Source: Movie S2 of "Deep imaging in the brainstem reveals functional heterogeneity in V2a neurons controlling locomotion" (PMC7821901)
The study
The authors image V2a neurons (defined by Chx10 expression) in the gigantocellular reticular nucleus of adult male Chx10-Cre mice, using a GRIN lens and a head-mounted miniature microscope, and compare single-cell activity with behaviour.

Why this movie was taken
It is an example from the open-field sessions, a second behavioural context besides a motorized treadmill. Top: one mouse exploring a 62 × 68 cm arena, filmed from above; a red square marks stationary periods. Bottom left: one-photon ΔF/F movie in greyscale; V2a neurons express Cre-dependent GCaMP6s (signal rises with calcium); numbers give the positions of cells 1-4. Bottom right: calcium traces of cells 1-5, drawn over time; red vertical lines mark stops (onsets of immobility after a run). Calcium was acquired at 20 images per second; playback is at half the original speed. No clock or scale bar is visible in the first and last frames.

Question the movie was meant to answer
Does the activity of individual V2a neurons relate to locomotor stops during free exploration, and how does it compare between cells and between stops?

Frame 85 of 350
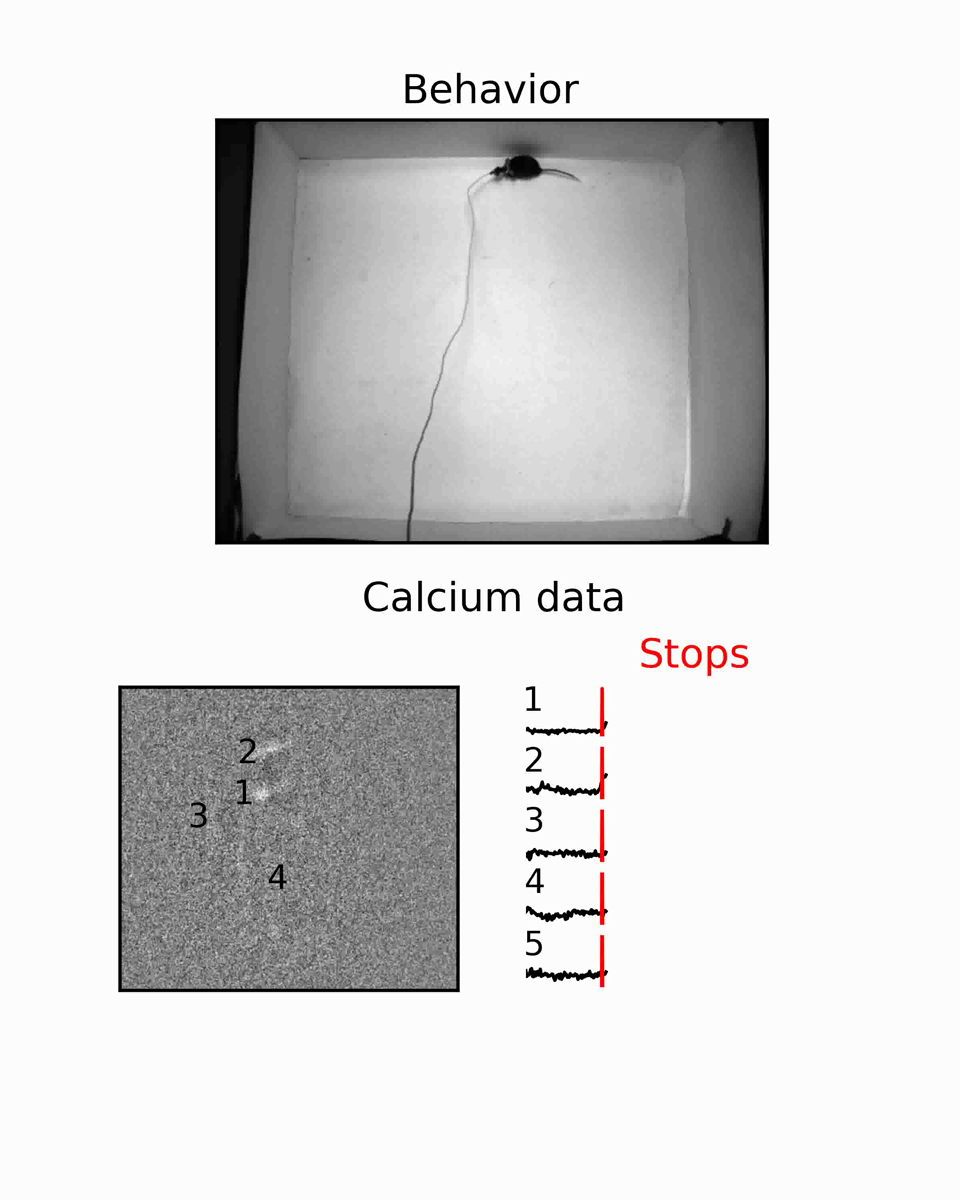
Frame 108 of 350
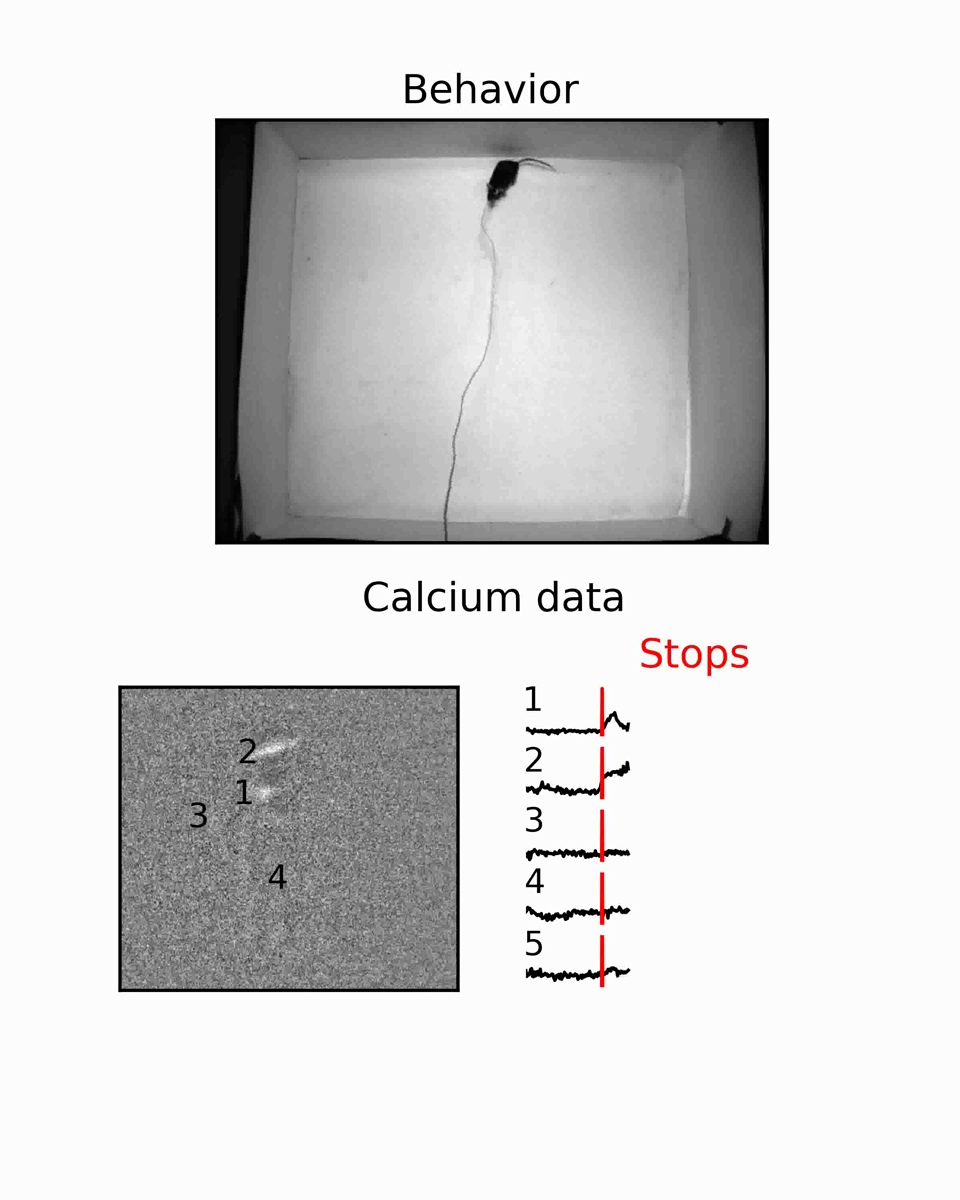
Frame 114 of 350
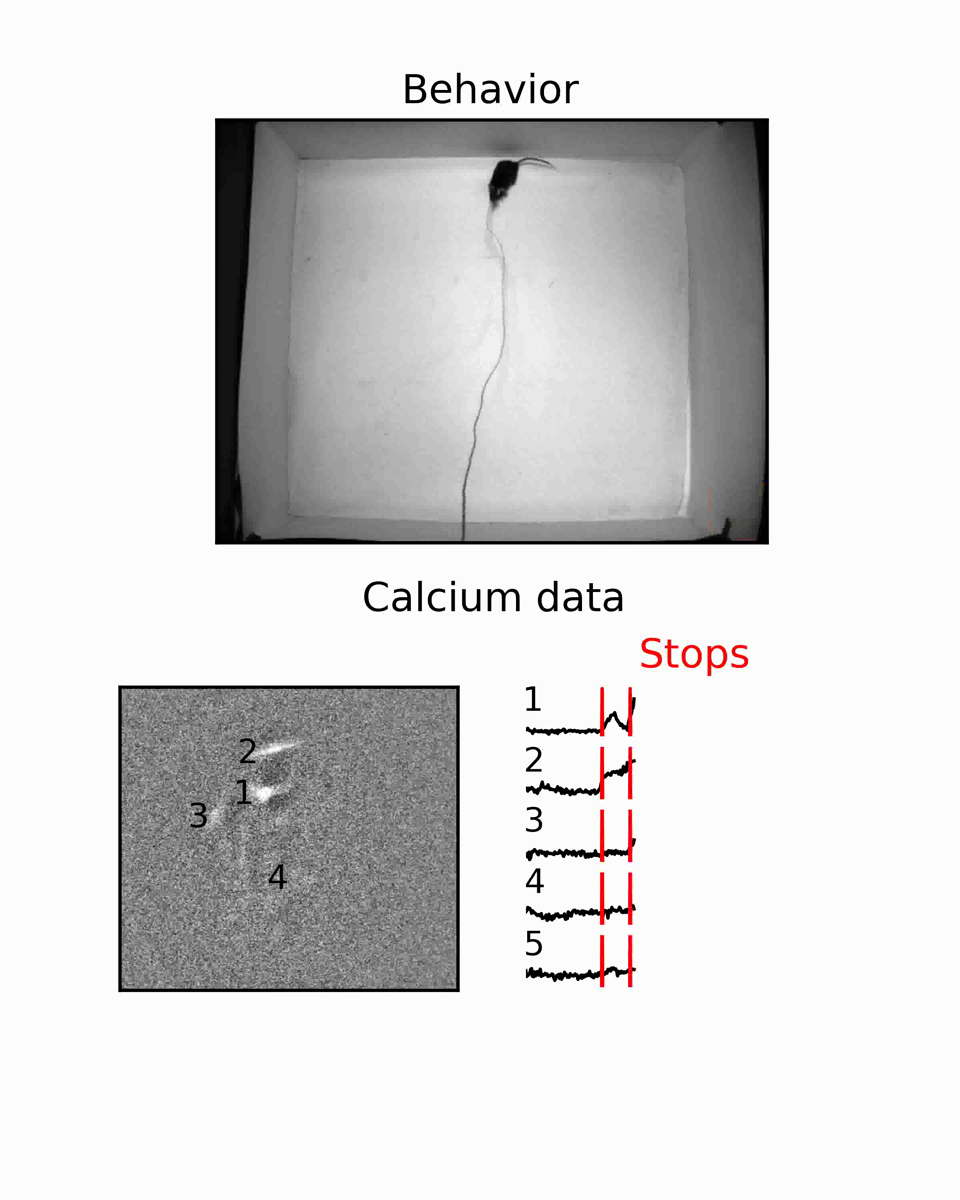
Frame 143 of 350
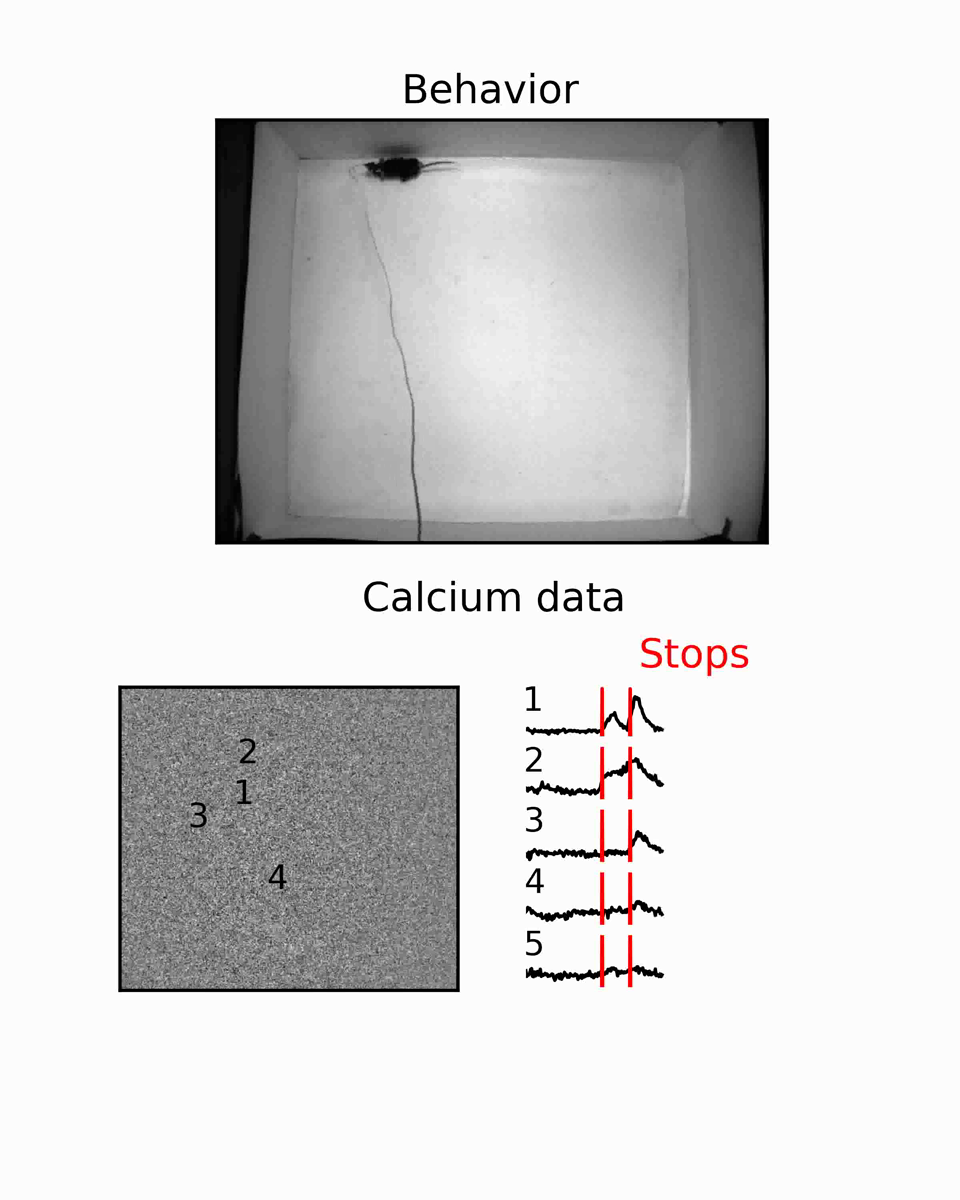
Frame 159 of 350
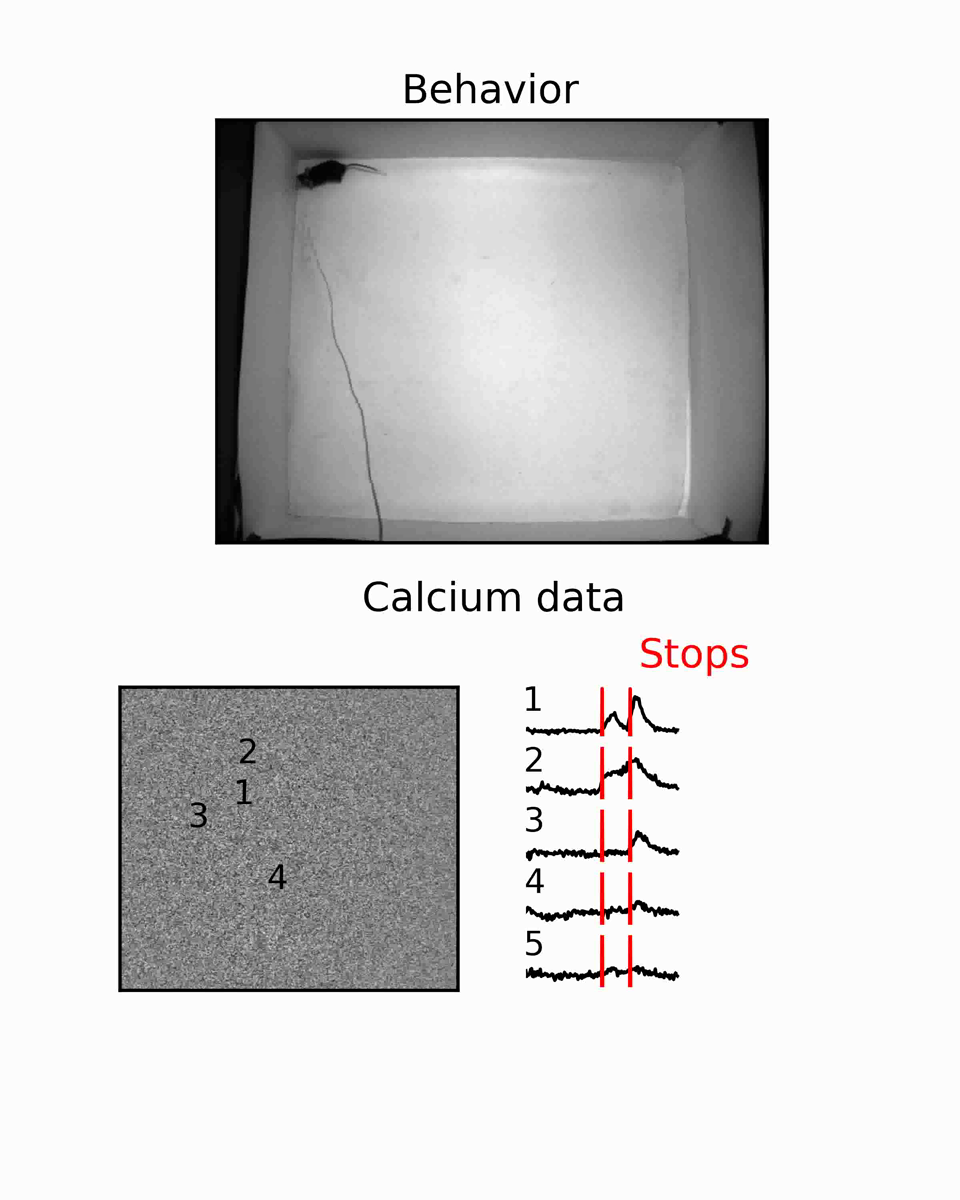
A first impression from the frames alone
V2a recruitment may accompany whole-body arrest, whereas stops with early head scanning stay silent. Seen: at recruiting stops the head and trunk stay almost unchanged for the first frames after onset (80–90, 110–120, 225–230, 277–290). At silent stops the head soon moves although stepping has ended: small adjustments after the third stop (165–170), a left turn at the fourth (200–210), and stirring then a left bend at the seventh (335–340). Inference: the notes looked for an explanation in braking and walls. The split may instead be between arrest of the whole body, head included, and a halt of stepping while exploration continues. A V2a burst could then signal global motor arrest rather than the end of locomotion. Only seven stops are available, head motion is judged by eye, and the third stop is a weak case because the mouse is motionless at first.

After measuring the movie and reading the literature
Head stillness does not explain silent stops
In one mouse, brainstem V2a cells fired at four of seven stops; the head clearly turned after only two of the three silent stops, and the cells also stayed silent at several moments when the whole animal was nearly motionless.

V2a neurons of the gigantocellular nucleus are thought to help halt locomotion, yet single cells respond at only some stops. The first reader proposed that they respond when the whole body freezes, head included, and stay silent when stepping ends but the head keeps scanning.

The recruitment half is sound: in one mouse, 4 of 7 scored stops recruit cells 1-3 to varying degrees and three are flat. The head half holds only in part. By optical flow the head turns 10 degrees or more within 0.45 s after 2 of 3 silent stops and 0 of 4 recruiting stops; the third silent stop turns 4 degrees, less than recruiting stop 5 at 8. Amount of head motion does not separate the groups (p=0.23-0.51). A silhouette measure of head direction separates all seven at some windows, but not at others, and not when flow or the body axis is used (p=0.057 at the same window). With four against three stops the lowest possible p is 0.029, and many measures were tried.

Stillness is also not sufficient. Figure 3B plots this epoch and draws further stop lines in it. Near frames 10 and 36 the mouse, head included, hardly moves, yet the cells stay flat; so do they from frame 340. Silent stop 7 opens with the stillest quarter second of all seven. Conversely, recruiting stop 5 sees the head move within 0.25 s and the body creep on.

Calcium rises within a frame of stop onset, before the head moves at silent stops. So head movement is not the earlier event. Whether a burst helps hold the head is untested; these files cannot test cause.

Movie S1 gives no support: it is a side view, tracking was poor, and one silent stop was as still as a recruiting one.

Turning is the stronger rival. The cell map matches mouse 1, whose lens lies to one side; two silent stops come with left turns, and Chx10 Gi activity falls in contralateral turns (PMC11001584). The hemisphere is not labelled, and a recruiting stop is also followed by a left turn.

The paper already reports unreliable recruitment and tests speed, deceleration and run duration. I found no test of head motion in its text or in Figs 3-6, S1, S3, S5 and S6. Whole-body arrest is known for Chx10 neurons of another nucleus (PMC10471498).

I conclude that the ordinary result, variable recruitment, is what the movie shows. The head-stillness idea is not supported; about a 6% chance remains for a weaker, one-way version.

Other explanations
1. Global-arrest signal, the reader's idea (about 7%). For: 0 of 4 recruiting v 2 of 3 silent stops have a head turn of 10 deg or more. Against: head path overlaps (p=0.23-0.51); still but silent at 160, about 10, about 36, 340 on, and the start of 330; stop 225 recruits though the head moves at +5 and the body creeps on.

2. Turning/side effect (about 20%). The cell map matches mouse 1 in Fig S1, whose lens lies to one side, on the right of the section as printed; hemisphere is not labelled. Silent stops 197 and 330 come with left turns. Chx10 Gi population activity falls in contralateral turns (PMC11001584), which fits if the lens is on the right. Against: it does not explain silent stop 160 (4 deg), and after recruiting stop 80 the mouse turns left while cell 2 stays raised.

3. Pre-stop speed/braking (about 5%): speed p=0.29; paper finds weak correlations only.

4. Duration of the stop (under 5%): stationary spans overlap, about 0.8, 1.2, 0.4, 1.5 s v 1.0, 0.9, 0.7 s (by eye).

5. Measurement artefact for the head split: compression jumps every 12 frames, cable over the back at 164-168, trunk shift at 160. Likely inflates the silhouette angle at 160.

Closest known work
PMC7821901 (source, opened): same cells and epoch; already reports unreliable recruitment. Left over as new: only the comparison with head motion, which does not hold up.
PMC11001584 (opened in part): nearest other paper. Same Chx10 Gi cells, calcium modulated by turn direction in mice; states activity was not related to stop events. Differs: turning, not head stillness at stops.
PMC10471498 (keyword passages): Chx10 neurons of the pedunculopontine nucleus drive arrest of all movement, head included. Same idea, different nucleus.
PMC6502437, PMC8715053 (abstracts only): GRN glutamatergic/Chx10 neurons; no such test seen.

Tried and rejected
Head pixel change, flow path (3 windows), net displacement and pre-stop speed: no separation. Head direction over 6 windows and by 4 measures: separates at the floor p in only 6 of 24 combinations, none of them by flow. Stop duration: overlaps. S1 tracking unreliable; the S1 dF/F spot failed twice. Head-angle jump at frames 79-80 is a heading reset in my script. My earlier claim that head direction 'separates fully' is withdrawn: it fails with flow and body axis.

